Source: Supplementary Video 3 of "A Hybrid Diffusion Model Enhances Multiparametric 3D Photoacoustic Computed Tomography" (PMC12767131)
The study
In PACT, pulsed laser light absorbed by tissue (e.g. by haemoglobin) produces ultrasound, which a hemispherical 1024-element array records. The authors test whether a trained model can process images made with far fewer elements, in live animals.

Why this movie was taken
It is the cardiac test. The heart region of a live rat is shown, apparently as maximum amplitude projections. Colour is normalised photoacoustic amplitude (dark blue low, yellow high). Four panels, left to right: "1024 full", all elements, limited by hardware to 5 Hz; "128 cluster", a block of 128 neighbouring elements, 20 Hz; "128C scratch", output of the model trained only on limited cluster data; "128C transfer", output of the model pretrained on 256 sparsely chosen elements, then fine-tuned. Printed clocks run from 0.00 to 7.95 s (7.80 s in the first panel, which updates less often). Wavelength and scale are not stated for this movie.

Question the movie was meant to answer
How do structural detail and signal changes over time in the beating heart region compare among the four image types?

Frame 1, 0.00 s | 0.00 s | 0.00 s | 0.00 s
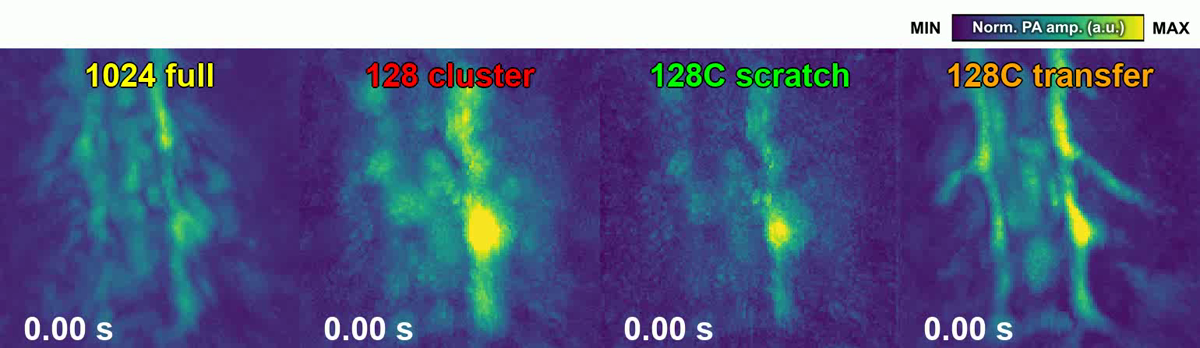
Haemoglobin packed in circulating red cells probably supplies most of the contrast in this live rat's chest, with some from myoglobin in heart muscle (PMC9807634): it absorbs the laser pulse, heats and expands, and emits ultrasound, so the signal reports mainly how much blood lies where, weighted by oxygenation (depending on wavelength) and by the light reaching it. The heart fills in diastole and ejects in systole, while breathing moves the chest wall more slowly. Anaesthetised rats run at about 3.5 to 7 beats per second depending on the drug (PMC4363998), so 5 Hz imaging would alias the beat, and 20 Hz would catch only three to six samples of each cycle.

At this first instant, blood fills two roughly parallel, lengthwise vessels in the full-array view, with weaker patches between them. They may be the internal thoracic vessels beside the sternum, which rat photoacoustic images show together with intercostal vessels (PMC9807634), with heart or sternal blood between, but a projection cannot settle depth. The 128-element cluster keeps mainly one vessel, broadened, with a saturated focus that could be pooled blood, a vessel junction or cardiac blood. Scratch output resembles it, with speckle. Transfer output restores both vessels and draws sharp oblique branches, plausibly intercostal, that the full array supports only faintly at this moment, so some could be supplied by the model. One frame cannot give the cardiac phase; the test is whether blood signal changes rhythmically here.

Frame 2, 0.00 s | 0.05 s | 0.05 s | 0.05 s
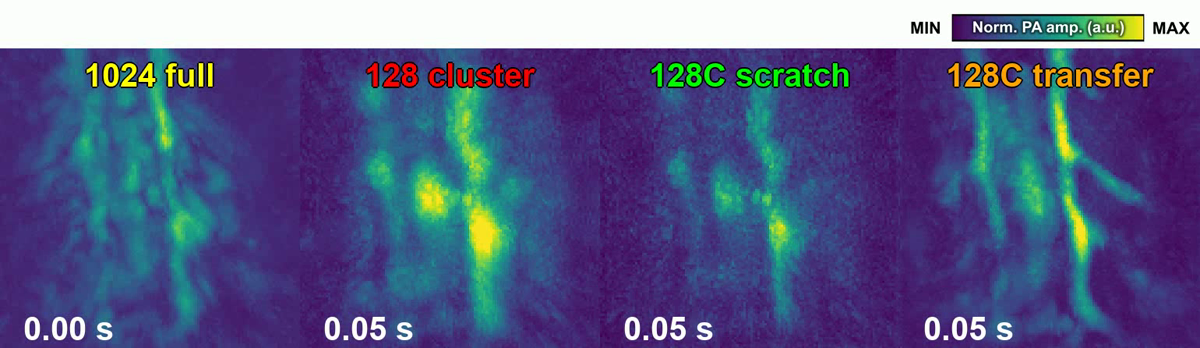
Blood between the two lengthwise vessels appears to have redistributed within 50 ms, about a sixth to a third of an anaesthetised rat's heartbeat. In the cluster data, a diffuse patch beside the main vessel becomes a compact, near-saturated focus, while the large focus on the vessel shrinks. Scratch output follows both changes, and transfer output shows a weaker version. A uniform change in laser energy would not drive signal up in one place and down in another, and the main vessel barely shifts, so bulk chest movement is also unlikely. A heart chamber or great vessel filling or swinging into view probably explains the medial gain, though one step cannot give the phase or show a rhythm.

The three panels share the same cluster recording, so their agreement is not independent, and the full array has not updated. In the transfer output, the opposite vessel's lower stretch and oblique branch fade as the medial signal rises. A vessel would hardly empty this fast, so its visibility has more likely changed, through heart movement beneath it, the stronger neighbouring signal, or the reconstruction itself; one step cannot separate these.

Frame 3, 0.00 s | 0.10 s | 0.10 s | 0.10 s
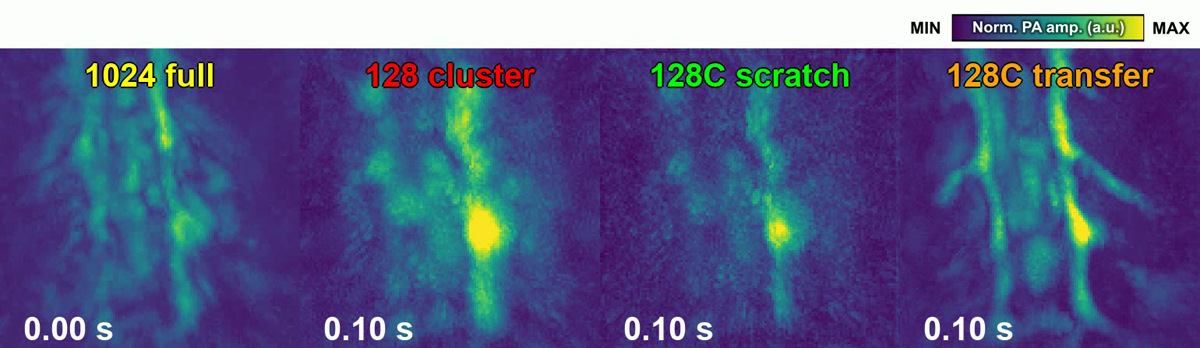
The blood signal between the two lengthwise vessels has now dropped about as fast as it rose. In the cluster data, the near-saturated medial focus breaks up into several weaker patches, while the focus on the main vessel enlarges again, reversing both changes of the previous step. The vessel itself stays in place, and the medial signal changes shape as well as strength, so neither whole-chest movement nor a simple brightness change explains this well. A moving heart wall or a chamber passing through part of its cycle probably does: a rise and fall sampled over 100 ms is fast enough for a heartbeat. Three samples cannot set the period, and one reversal is not yet a rhythm or a way to separate filling from ejection.

Scratch output follows the medial fading and keeps the vessel focus. Transfer output also weakens the medial patch, and the opposite vessel's lower stretch and oblique branch return. That vessel now fades and recovers in opposition to the medial signal, so its visibility may be tied to the same cardiac movement, or to how the model handles the changing input. The full array, still at 0.00 s, cannot check either.

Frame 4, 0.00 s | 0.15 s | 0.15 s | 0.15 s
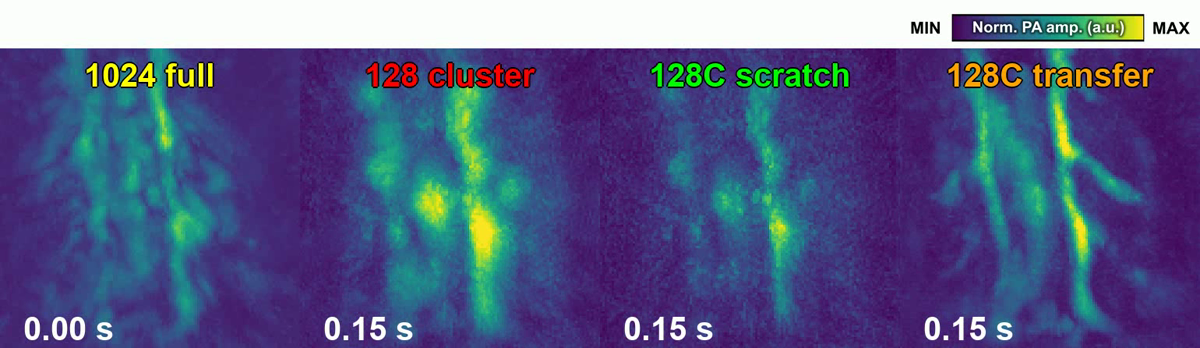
Blood signal between the lengthwise vessels has risen again, 100 ms after its first peak, which makes a repeating cardiac movement more likely. In the cluster data, the weak medial patches give way to one compact, near-saturated focus, while the focus on the main vessel narrows. The vessel stays in place, so a heart chamber or wall returning toward an earlier position is still the likeliest cause.

The timing needs care. Peaks 100 ms apart would mean about 600 beats per minute, fast for an anaesthetised rat, but the signal is not quite as strong as at 0.05 s and may still be rising. Coarse sampling of a slower beat, two events within one cycle, or shot-to-shot alternation could all produce this pattern.

Scratch output recovers the medial focus weakly. Transfer output turns it into a fainter elongated streak, and the opposite vessel's lower stretch and oblique branch fade once more. Their fading has now coincided with both medial rises, so it follows the cycle rather than coming and going at random, though real movement and reconstruction remain unseparated.

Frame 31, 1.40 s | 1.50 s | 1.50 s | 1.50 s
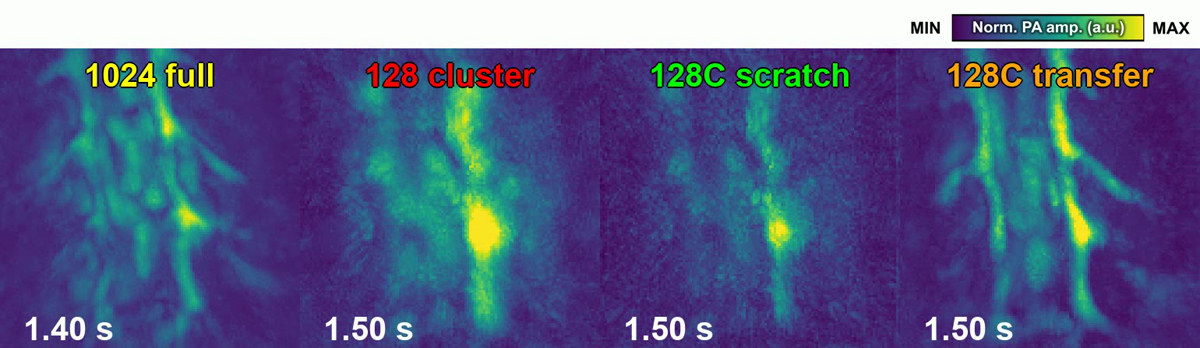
The heart region is still cycling blood signal in the same place, and its period now looks plausible. In the cluster data, the medial focus peaks at 1.40 s, fades at 1.45 s and has dispersed by 1.50 s, closely matching 1.35 s. About 150 ms per cycle means roughly 400 beats per minute, close to the 404 measured in rats under isoflurane (PMC4363998), though this rat's anaesthetic is not stated. The graded fall argues against shot-to-shot alternation. The focus on the main vessel swells as the medial one fades; systole and diastole remain unassigned.

A slower event interrupted the beat. From 0.65 to 0.90 s the main vessel slid along the body axis by about 4% of the field, the medial signal broke into a streak and a patch, and both then recovered. A breath moving the chest wall and heart probably explains this.

The full array, blurred at 0.00 and 0.20 s, showed oblique branches on both vessels from 0.40 to 1.20 s, so they are probably real intercostal branches. At 1.40 s it shifts as the cluster did at 0.80 s, so the recordings are probably not simultaneous. The opposite vessel's lower stretch also weakens there at 1.20 s, so its fading in the transfer output may be partly real. Scratch output tracks the pulsation but misses most branches.

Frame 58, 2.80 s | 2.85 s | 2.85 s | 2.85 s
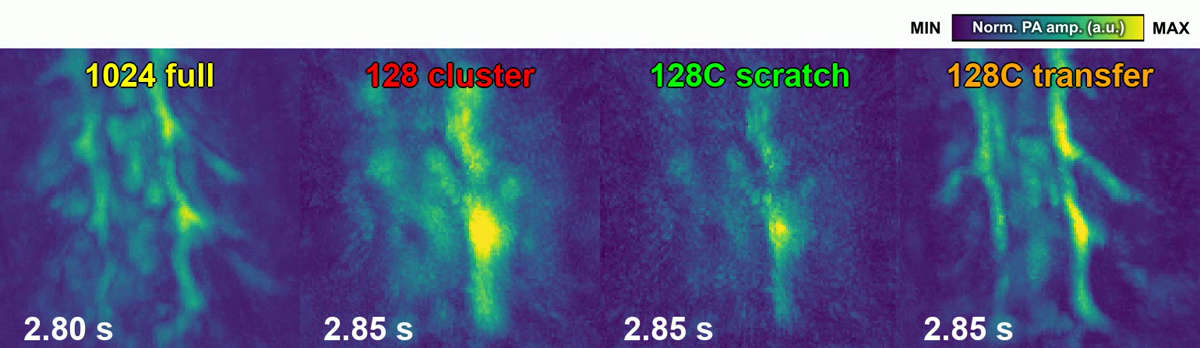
The heart is beating as before and has come back to the same place after another breath. In the cluster data, the main vessel slid along the body axis from 2.10 to 2.30 s while the medial signal broke into a streak and a patch, and both had recovered by 2.40 s; that is about 1.4 s after the first such displacement, or some 42 breaths per minute.

Between breaths the beat is regular. The medial focus jumps from weak patches at 2.70 s to near-saturation at 2.75 s, spreads and fades at 2.80 s, and by 2.85 s is close to its 2.70 s form. The earlier peak, at 1.40 s, lies 1.35 s before this one, or nine cycles of 150 ms, consistent with about 400 beats per minute. The rise looks faster than the fall, but neither phase can be called systole. A second, weaker patch further along the midline brightens with the peak, suggesting that a larger part of the heart takes part.

Scratch output follows the main pulse; transfer output shows it weakly but keeps the branches. The full array, sharp at 2.60 s, is displaced and kinked at 2.80 s, 1.4 s after its last disturbance. Its 200 ms updates would turn this beat into an apparent cycle of roughly 650 ms.

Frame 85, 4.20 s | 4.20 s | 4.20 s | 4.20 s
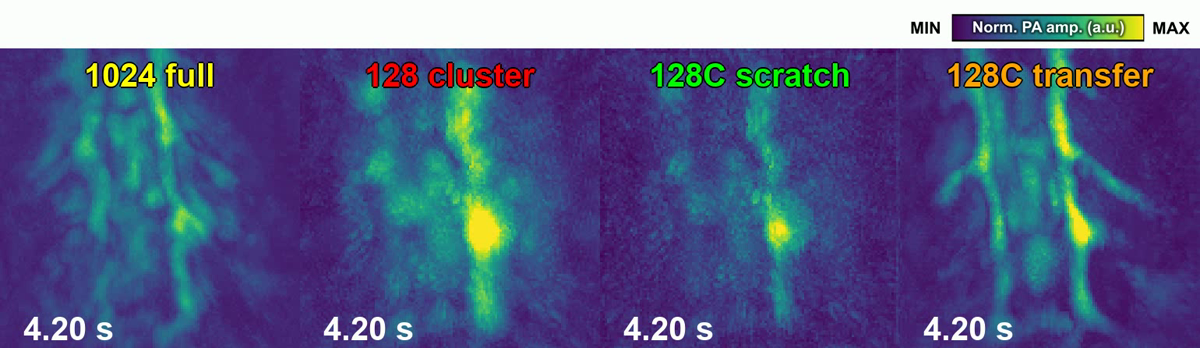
The heart keeps the same rhythm, again interrupted once by a breath. In the cluster data, the main vessel and medial signal were displaced from 3.50 to 3.70 s, about 1.4 s after the previous breath, and then settled back. The medial blood signal is a weak patch at 4.05 s, builds through 4.10 s, peaks at 4.15 s and has dispersed by 4.20 s, nearly restoring its 4.05 s form. That peak comes 1.40 s after the one at 2.75 s, so nine beats would average about 155 ms, still near 400 per minute. Here the rise looks graded and the fall abrupt, the reverse of the last close view, probably because 50 ms sampling catches slightly different parts of each beat.

The full array's lengthwise vessels turn from smooth at 4.00 s to kinked, blurred and shifted along the body axis at 4.20 s, while they stay put in the cluster data. Its previous disturbance was at 2.80 s, so it shows the same 1.4 s rhythm at other clock times. That points to breathing in two recordings that were not simultaneous.

Transfer output keeps sharp branches, but the opposite vessel's lower stretch again fades around the medial peak.

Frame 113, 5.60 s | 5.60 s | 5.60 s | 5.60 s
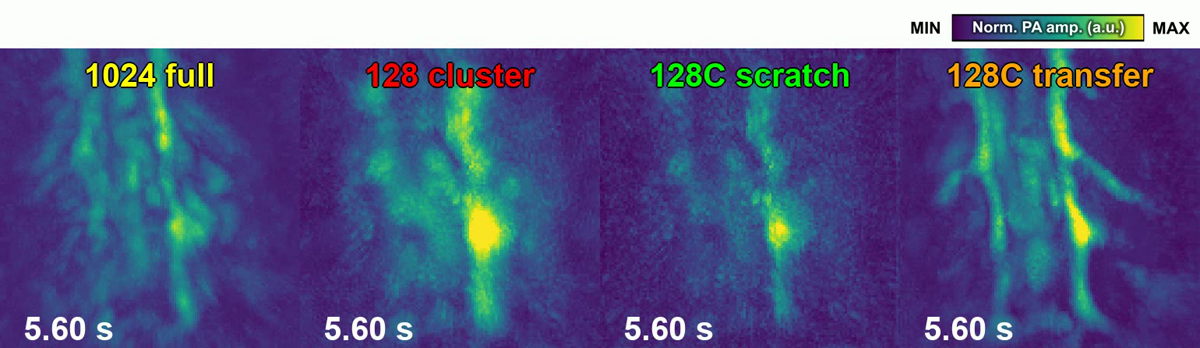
The heart is still beating at the same rate, with one more breath in this interval. In the cluster data, the main vessel and medial signal were displaced from about 4.95 to 5.20 s, about 1.4 s after the previous breath, and had returned by 5.25 s. The medial signal peaks at 5.50 s, contracts to a smaller, rounder focus at 5.55 s and disperses by 5.60 s, closely matching 5.45 s. The 4.10 s since the 1.40 s peak would hold about 27 beats of 152 ms, near 395 per minute. At the peak, the lower midline patch also brightens and the vessel focus narrows, probably because one cardiac movement reshapes blood across the region.

The full array stayed blurred and displaced at 4.40 s, was sharp from 4.60 to 5.40 s, and is kinked and blurred again at 5.60 s. Breathing remains the likely cause, and since the cluster vessel moved at 5.05 s but stays put now, the two recordings are probably not simultaneous.

Transfer output again loses the opposite vessel's lower stretch at the peak and restores it by 5.60 s, whereas scratch output follows the pulse with few branches.

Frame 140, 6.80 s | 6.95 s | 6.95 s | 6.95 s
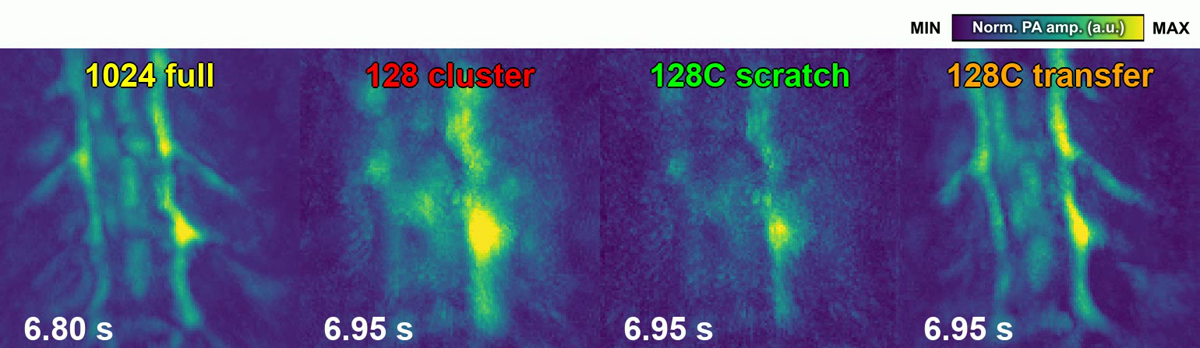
The heart is still beating at a steady rate and has settled back after another breath. In the cluster data, the main vessel was displaced from 6.40 to 6.60 s, about 1.4 s after the last breath, and the medial signal split at 6.50 s into an oblique streak and a separate patch. After recovery, the medial signal is a weak patch at 6.80 s, flattens at 6.85 s, becomes one near-saturated focus at 6.90 s, and by 6.95 s closely matches 6.80 s. This peak falls 1.40 s after the one at 5.50 s, so the 5.50 s since 1.40 s would hold about 36 beats averaging 153 ms, near 393 per minute if nine beats per gap is right.

The full array, most displaced at 5.80 s, is sharp again from 6.00 to 6.80 s; that recovery fits an intermittent breath rather than lasting displacement. It also resolves the focus on the main vessel as a triangular widening that looks like a branch junction. That favours vessel blood over a chamber there, with the beat probably changing how strongly it appears.

Transfer output again fades the opposite vessel's lower stretch at the 6.90 s peak; the full array shows that stretch weak at 6.00 and 6.60 s and continuous at 6.20 and 6.80 s, so the fading is probably partly real. Scratch follows the pulse without the branches.

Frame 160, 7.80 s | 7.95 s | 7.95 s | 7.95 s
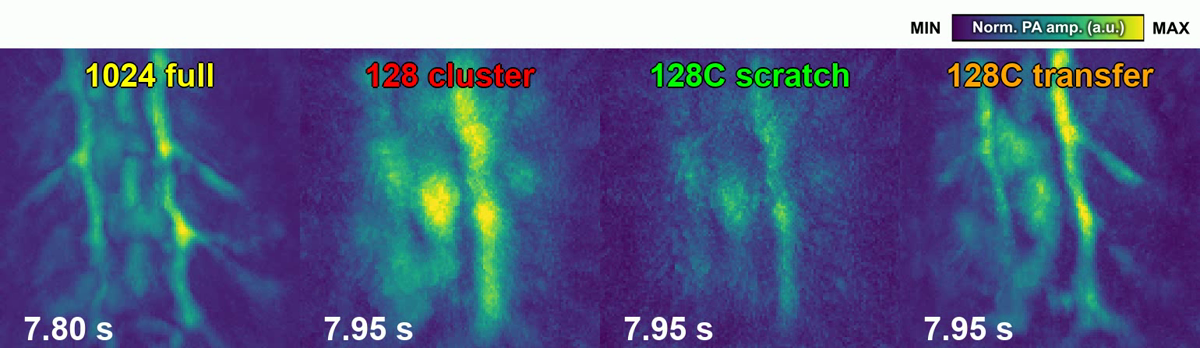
The heart keeps beating as a new breath begins. In the cluster data, the medial blood signal peaks at 7.80 s, shrinks at 7.85 s, splits by 7.90 s into an oblique streak and a separate patch, then regathers into one focus at 7.95 s. The main vessel shifts sideways from 7.85 s on, and the split resembles the one at 6.50 s, about 1.4 s earlier, so displacement by breathing probably explains the altered shape. That makes this gap a poor measure of the period on its own. Over the longer run, the 6.55 s since the 1.40 s peak would hold about 43 beats averaging 152 ms, near 394 per minute. The focus on the main vessel still widens and narrows in opposition to the medial one.

The full array was displaced at 7.20 s, 1.4 s after its last disturbance, and is sharp from 7.40 s. It has a narrower vessel focus than at 6.80 s, but shows no comparably strong medial focus and cannot follow this beat. Transfer and scratch outputs follow the medial pulse about equally strongly, but only transfer also draws both lengthwise vessels and some branches. The opposite vessel's lower stretch stays weak in it from 7.80 to 7.95 s.

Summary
Haemoglobin in red cells probably supplies most of the signal, with some from heart-muscle myoglobin (PMC9807634), so these projections show mainly blood in the rat's chest being moved by heartbeat and breath. Two lengthwise vessels, probably internal thoracic, carry oblique, probably intercostal branches; medial blood signal between them pulses. In the cluster data the pulse recurs every 152 to 153 ms from 0.05 to 7.80 s, about 394 beats per minute, close to the 404 measured in rats under isoflurane (PMC4363998). Lined up by phase, beats between breaths rise faster than they fall, but systole cannot be assigned.

A slower rhythm interrupts the beat. Around 0.8, 2.2, 3.6, 5.1, 6.5 and 7.9 s in the cluster data, the main vessel and the medial signal are displaced for about 0.25 s, then recover. At its greatest the vessel moves about 4% of the field along the body axis. The interval of about 1.4 s, or 42 per minute, is probably breathing.

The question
The movie answers this partly. The full array shows both vessels and their branches best between breaths (0.40 to 1.20, 4.80, 6.80 and 7.60 s); it is displaced or blurred at 0.00, 1.40, 2.80, 4.20 to 4.40, 5.60 to 5.80 and 7.20 s. At 5 Hz it cannot follow each beat, though its vessel focus varies at the slower rate expected of an aliased heartbeat. Cluster data show the strongest medial pulse but broaden the main vessel and largely lose the other. On the display scale, scratch output keeps about 70% of the cluster's pulse height and transfer about 55%; scratch has speckle and few branches, while transfer best combines vessels and branches with a visible pulse. In transfer, the opposite vessel's lower stretch fades at each medial peak. The full array also weakens that stretch on some updates, so part of this is probably real. The full array shows no medial focus as strong as the cluster's, so the limited view may exaggerate it. The two recordings breathe at different clock times, so there is no simultaneous reference, and the accuracy of frame-by-frame detail remains untested.

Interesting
First, the chest vessels and heart move together every 1.4 s, and the full array shows the same direction and size of shift about 0.6 s away from the cluster on the clock. I am confident of the slow rhythm and that the recordings were separate, and fairly confident that breathing is the cause. Recording respiration, or changing the ventilation rate if the animal is ventilated, would test it.

Second, the medial focus and the focus on the main vessel tend to change in opposition between breaths, and the opposite vessel's lower stretch fades with the medial rise. This could reflect a chamber moving or filling beneath the vessels, or overlapping depths and normalisation. I am confident of the pattern, unsure of its cause. Depth-resolved images gated to an electrocardiogram, with ultrasound, would separate these.

Third, slightly more than nine beats fit each breath, and the pulses look irregular during breaths. Yet between breaths the rate stays at about 391 to 397 per minute, and beats keep step across breaths to within about 35 ms, so any respiratory change in heart rate is small and displacement probably explains most of the irregularity. Beat intervals from an electrocardiogram, before and after vagal blockade with atropine, would test this.

